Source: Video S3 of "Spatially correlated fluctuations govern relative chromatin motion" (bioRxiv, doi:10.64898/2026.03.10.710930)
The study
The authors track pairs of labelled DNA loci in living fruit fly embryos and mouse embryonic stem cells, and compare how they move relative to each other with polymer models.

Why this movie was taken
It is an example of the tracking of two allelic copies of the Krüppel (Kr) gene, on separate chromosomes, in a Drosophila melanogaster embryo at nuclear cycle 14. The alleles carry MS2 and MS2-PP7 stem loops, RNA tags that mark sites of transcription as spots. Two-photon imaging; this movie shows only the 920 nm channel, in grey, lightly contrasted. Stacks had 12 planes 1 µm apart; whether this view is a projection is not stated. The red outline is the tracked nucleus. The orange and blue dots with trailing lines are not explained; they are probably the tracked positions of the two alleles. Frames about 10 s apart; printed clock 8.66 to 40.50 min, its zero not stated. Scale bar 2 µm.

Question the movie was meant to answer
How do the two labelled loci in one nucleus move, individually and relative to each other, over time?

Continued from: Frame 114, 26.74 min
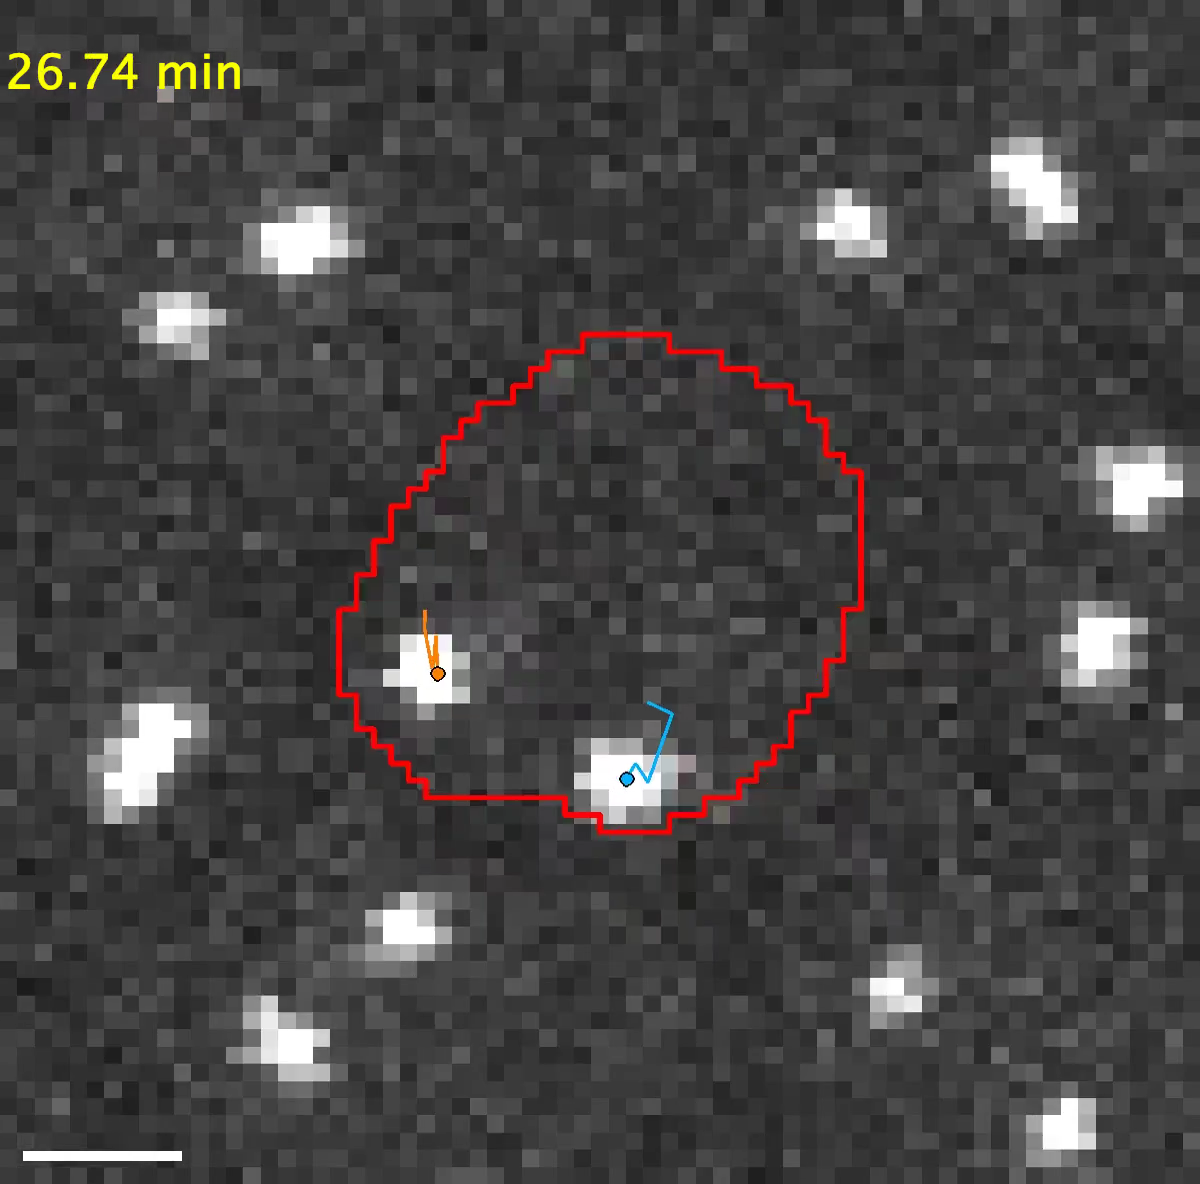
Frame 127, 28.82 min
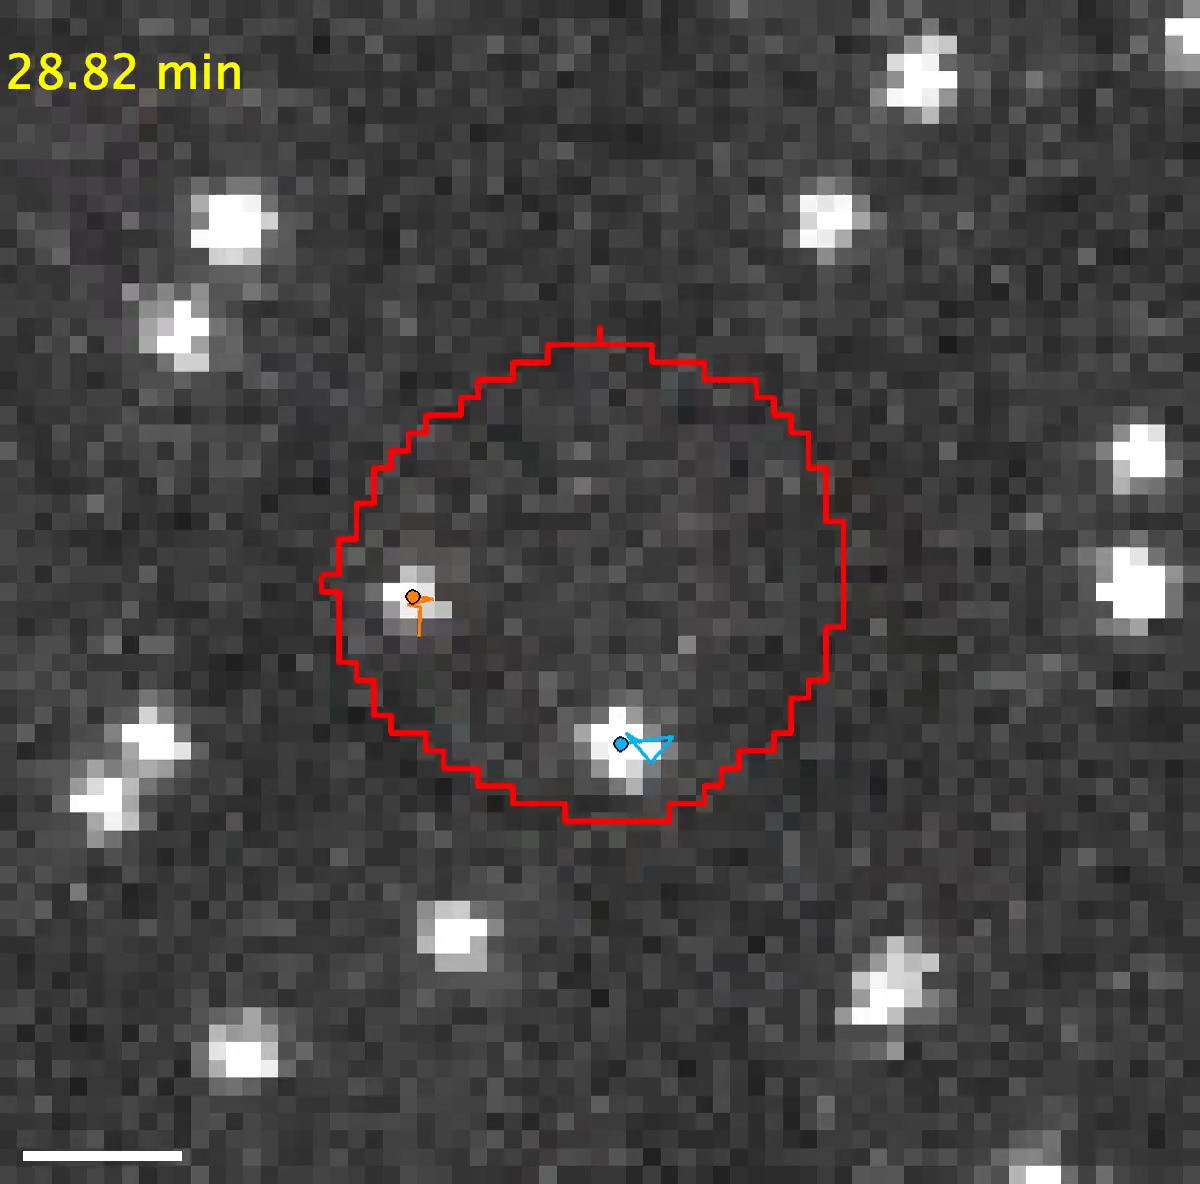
The large neighbouring spot resolves into two active sites about 1 µm apart by 28.82 min, which supports the earlier suggestion that it held two close Krüppel alleles. A wider movie of the same embryo, with nuclei labelled, shows it is the only active site in its nucleus, where surrounding nuclei usually show two, so two alleles side by side are likelier than widely separated sister chromatids. The spot stayed merged, alternately round and elongated, until at least 28.50 min, so the alleles probably remained close for many minutes, perhaps by pairing, but were still able to part.

The tracked alleles stay unpaired: their in-plane separation fluctuates between about 2.6 and 3.2 µm, with brief stretches to 3.5 µm at 27.54 min and 3.6 µm at 28.50 min, then falls to 3.2 µm. The upper allele moves about 1 µm along its side of the nucleus, its partner less than half that, and the line joining them turns by about 20° after 27.06 min, so nuclear rotation may add to chromatin motion.

The upper allele's spot also dims and shrinks from 28.18 min, probably through fewer nascent transcripts. Conversely, a lower neighbouring spot brightens from 27.86 min.

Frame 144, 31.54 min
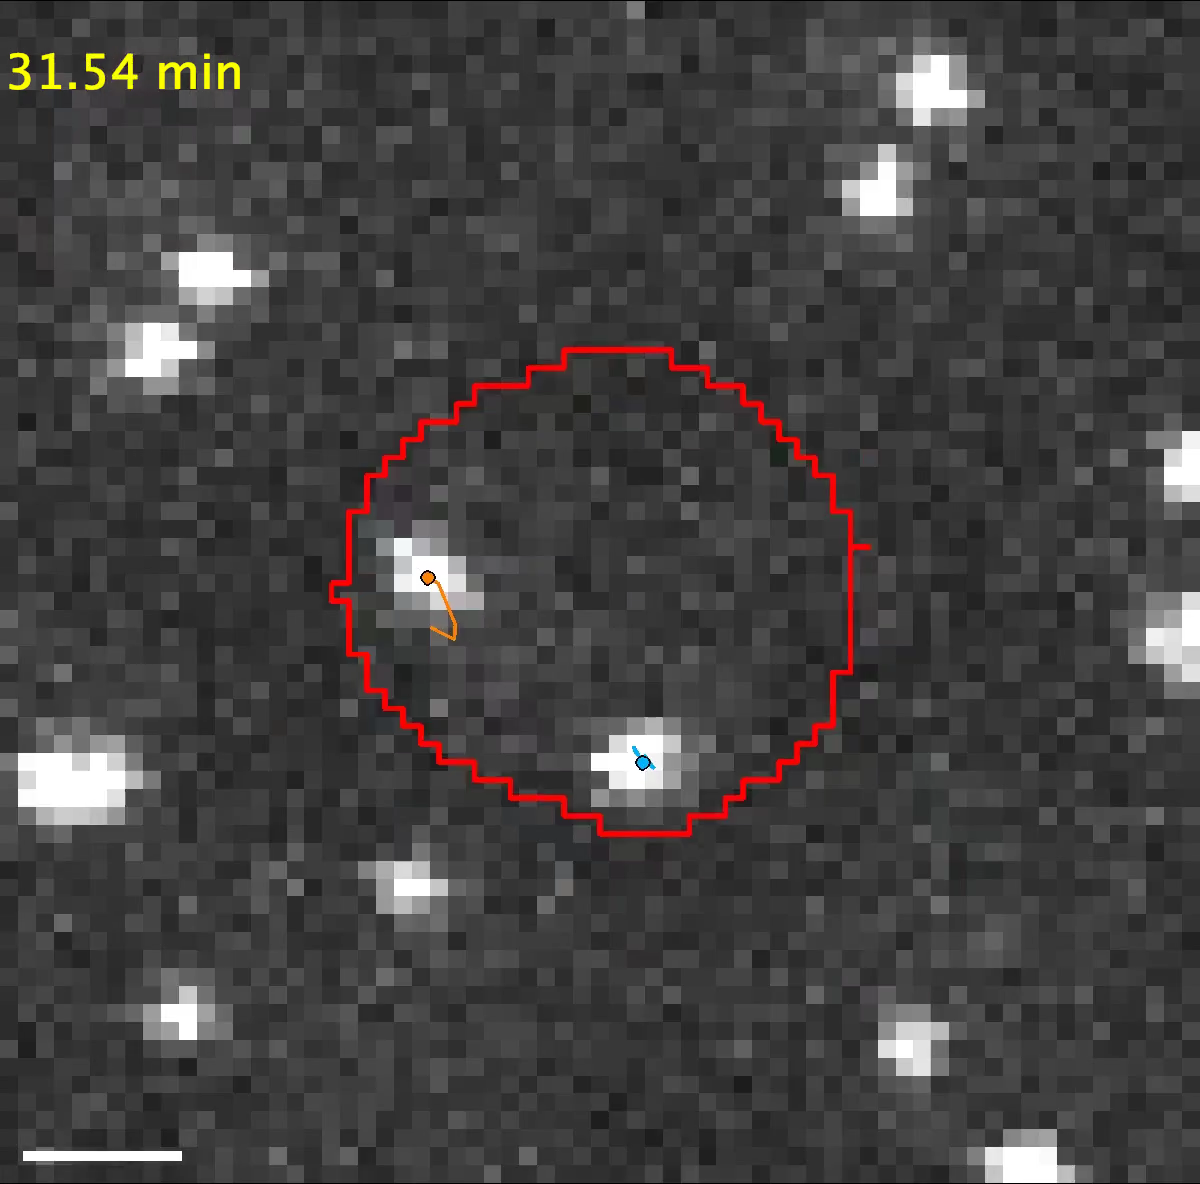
The two close active sites in the neighbouring nucleus come back together, so their 1 µm parting was brief. They touch again by 28.98 min, round up at 29.78 min, then stay one bright, elongated spot whose long axis turns by nearly 90° between 31.06 and 31.54 min. This fits two loci held close while jiggling around each other, and strengthens the case for paired alleles, though overlap at different depths remains possible.

The tracked Krüppel alleles stay unpaired. Their separation jumps to about 3.7 µm at 28.98 min, when the upper allele darts outward, and recoils to about 2.9 µm within 20 s as it moves back by some 0.7 µm. It then fluctuates between about 2.7 and 3.2 µm until the last 20 s, when the gap widens to about 3.6 µm: first the upper allele steps away by about half a micrometre, then its partner does. The upper allele stays dim until about 29.8 min and is bright again by 30.10 min, so its dimming was transient.

One allele in the lower left nucleus fades from about 29.5 min and largely recovers by 31.54 min while its partner stays bright, as bursting of a single allele would give. The upper right pair opens to about 2.8 µm, then closes to 1.5 µm.

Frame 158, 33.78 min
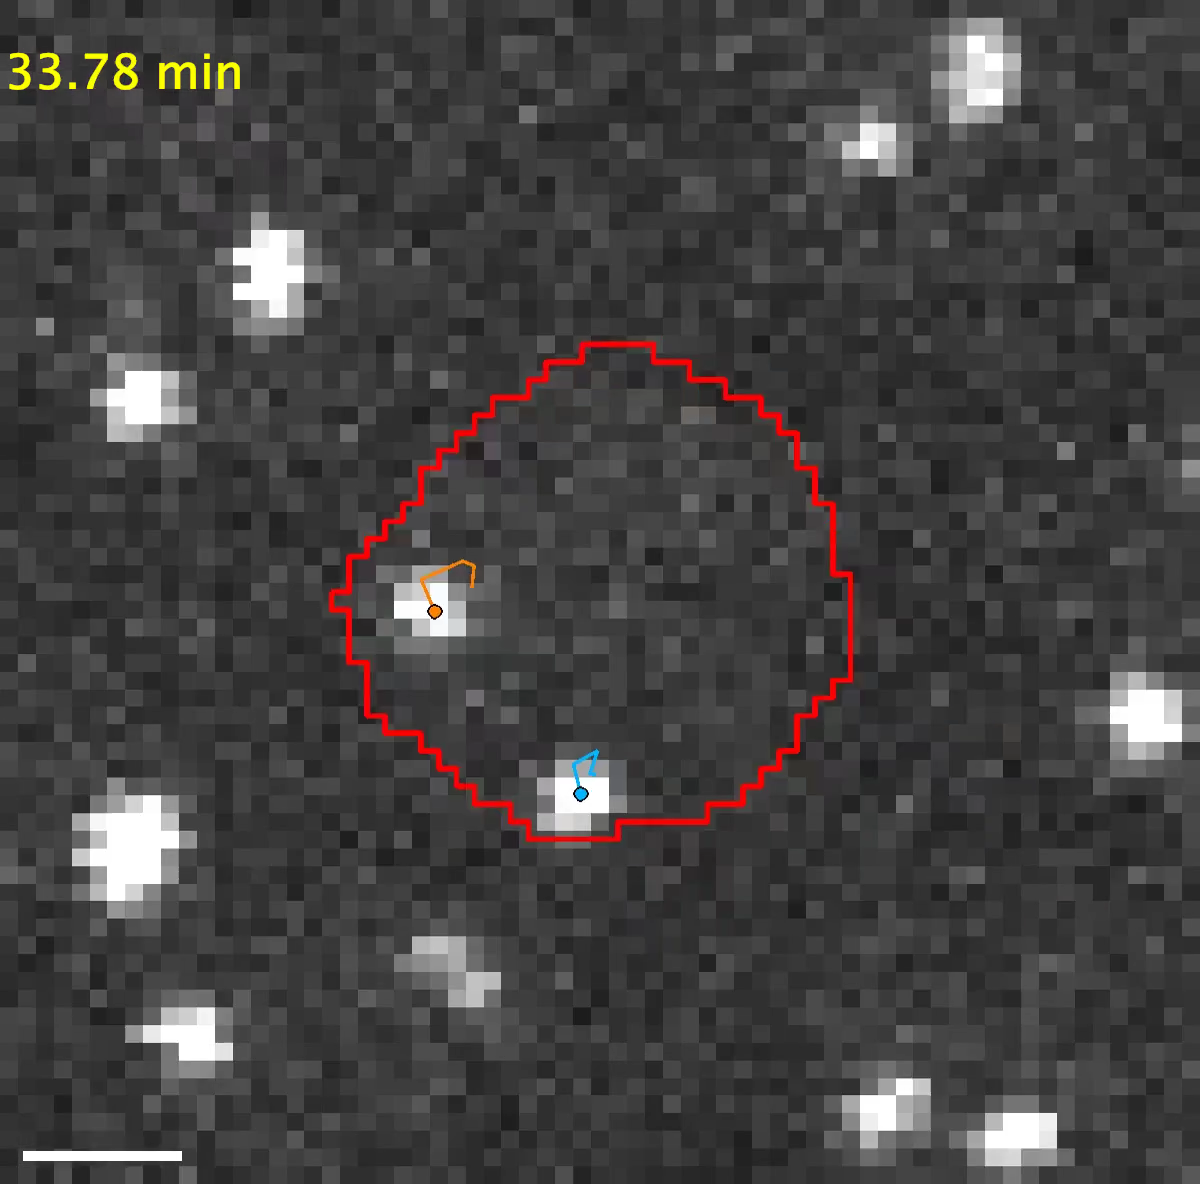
The Krüppel chromatin relaxes from its latest stretch, with both alleles still transcribing and unpaired. Their in-plane separation stays near 3.4–3.7 µm until 32.66 min, then falls to about 2.8 µm by 33.14 min and holds near 2.9 µm. The allele beside the envelope does most of the closing, slipping roughly 0.6 µm along the nuclear margin toward its partner's side, so this locus is still mobile where it is confined. In the last step both alleles and several neighbours appear to shift the same way by about 0.4 µm; this matches the view re-centring on the nucleus, and the separation does not change.

The upper allele looks ragged or elongated from 32.34 to 32.98 min, with a changing axis, then compacts. This outlasts its earlier single-frame elongations, modestly favouring jiggling sister chromatids over acquisition motion alone.

The close neighbouring sites stay merged, while the upper right pair fluctuates between about 0.9 and 1.6 µm. In the lower left nucleus it is now the other allele that fades, dim from about 32.2 min and split at 33.78 min, while its formerly faint partner is bright. Such alternation between alleles of one nucleus favours independent bursting.

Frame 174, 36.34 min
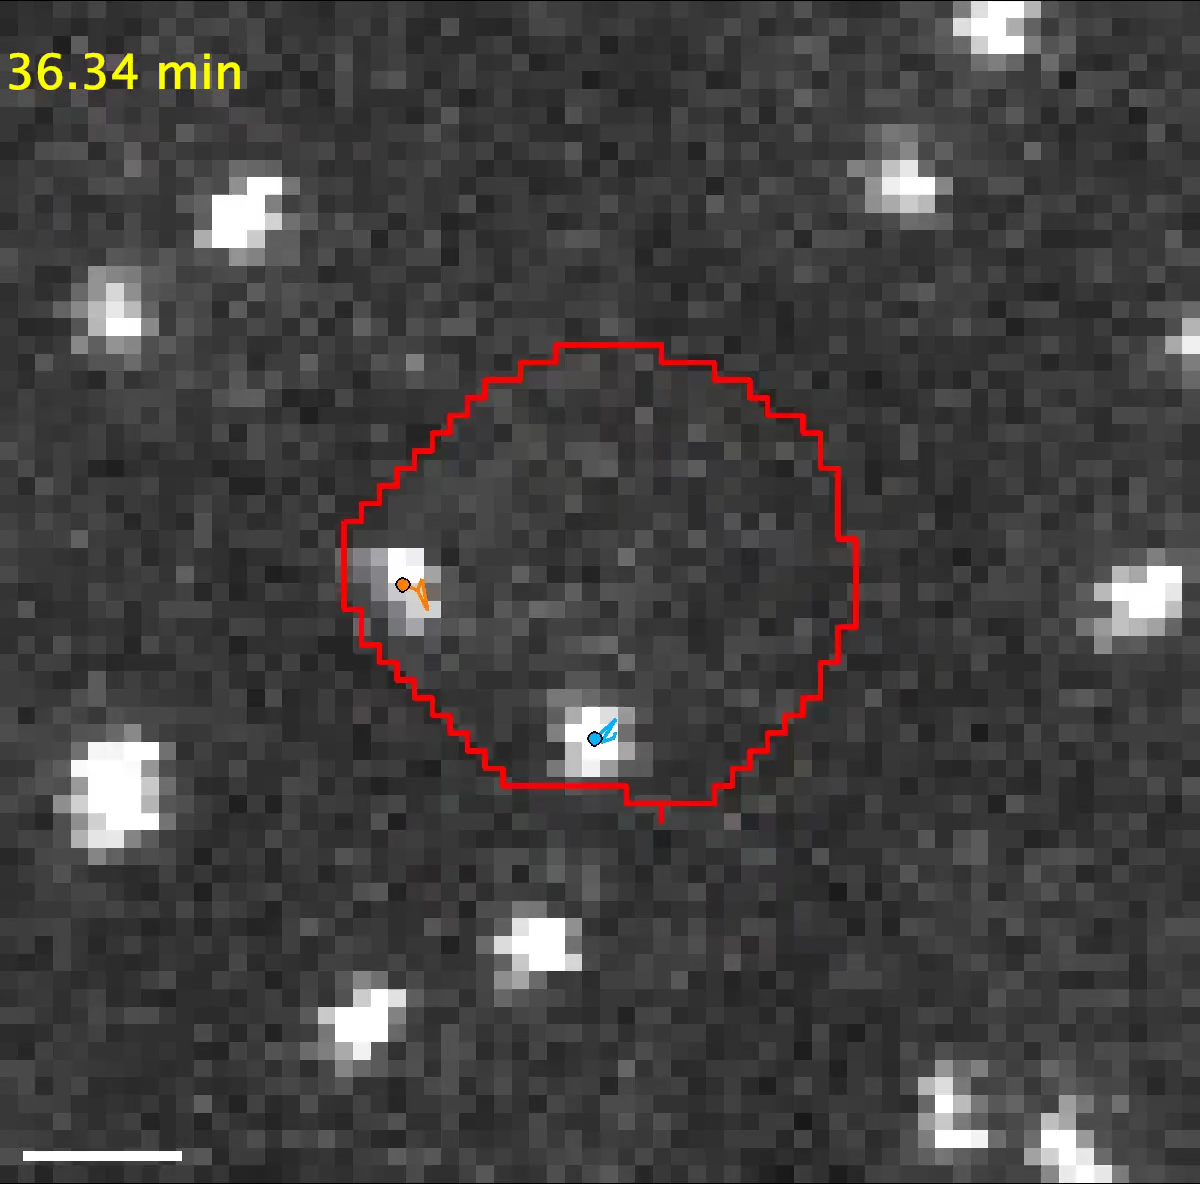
The lower Krüppel allele makes the fastest excursion of this interval and is largely pulled back, again without pairing. In-plane separation holds near 2.9–3.3 µm until 35.06 min, reaches about 3.6 µm at 35.54 min as this allele darts nearly 1 µm along the nuclear margin in half a minute, then drops to about 3.1 µm in the next 10 s. Several loci in nuclei below appear to shift the same way, but re-centring of the view accounts for only about 0.3 µm; most of the dart belongs to this locus and fits a chromatin kick and recoil. Both alleles keep transcribing; the upper one stays near the margin.

The dim, split neighbouring spot is compact and bright again by 34.58 min, so its fading was a transient gap between bursts or a depth shift. Its probable partner drifts steadily about 2.2 µm, bringing the two from 3.4 to 2.0 µm by 35.06 min, then they part to about 2.4 µm. That drift lasts longer than jitter, suggesting nuclear turning or displacement.

The close neighbouring sites stay merged while their long axis changes, still consistent with paired alleles.

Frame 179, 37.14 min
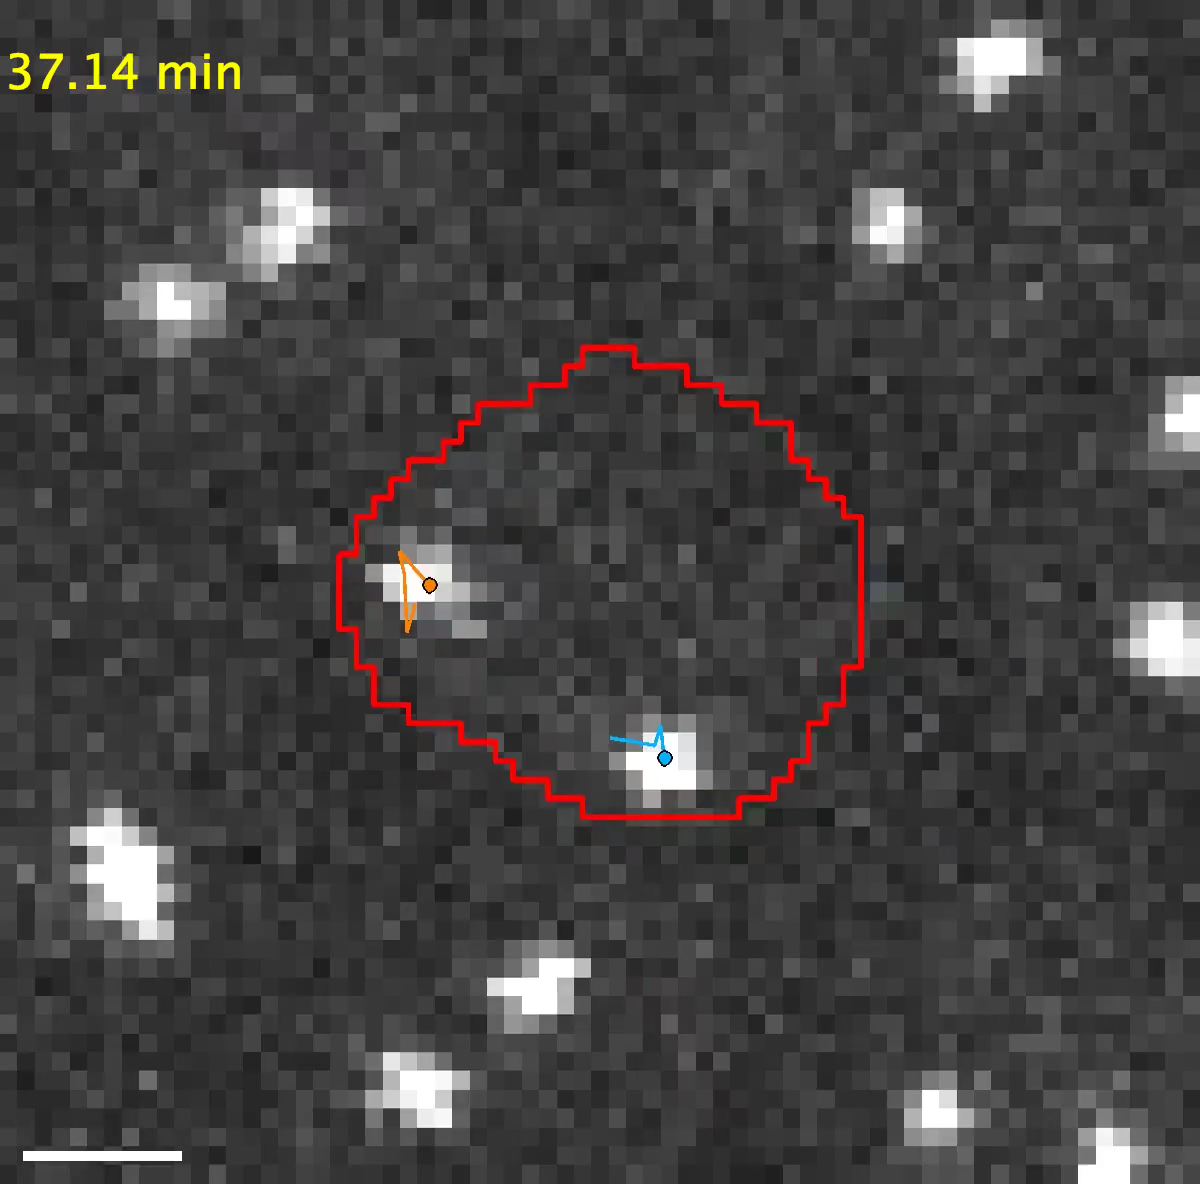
The Krüppel chromatin stretches abruptly, with both alleles transcribing and unpaired. Their in-plane separation falls gently from about 3.1 to 2.9 µm, then jumps to nearly 3.9 µm between 36.66 and 36.82 min, close to the widest seen. Unlike earlier jumps made mainly by one locus, this one is shared: each allele moves about 0.6–0.7 µm along its own part of the nuclear margin, in nearly perpendicular directions. Most neighbours do not follow, so two chromatin kicks, or nuclear tilting, are more likely than displacement of the whole field.

Recoil is slower this time: the gap holds near 3.9 µm and is still about 3.7 µm at 37.14 min. In that last step both alleles and most neighbours shift roughly the same way by a few tenths of a micrometre, largely because the view follows the nucleus; this changes individual tracks much more than their separation.

The close neighbouring sites stay merged and become elongated again, still compatible with paired alleles. Two other probable pairs draw slightly closer, without merging.

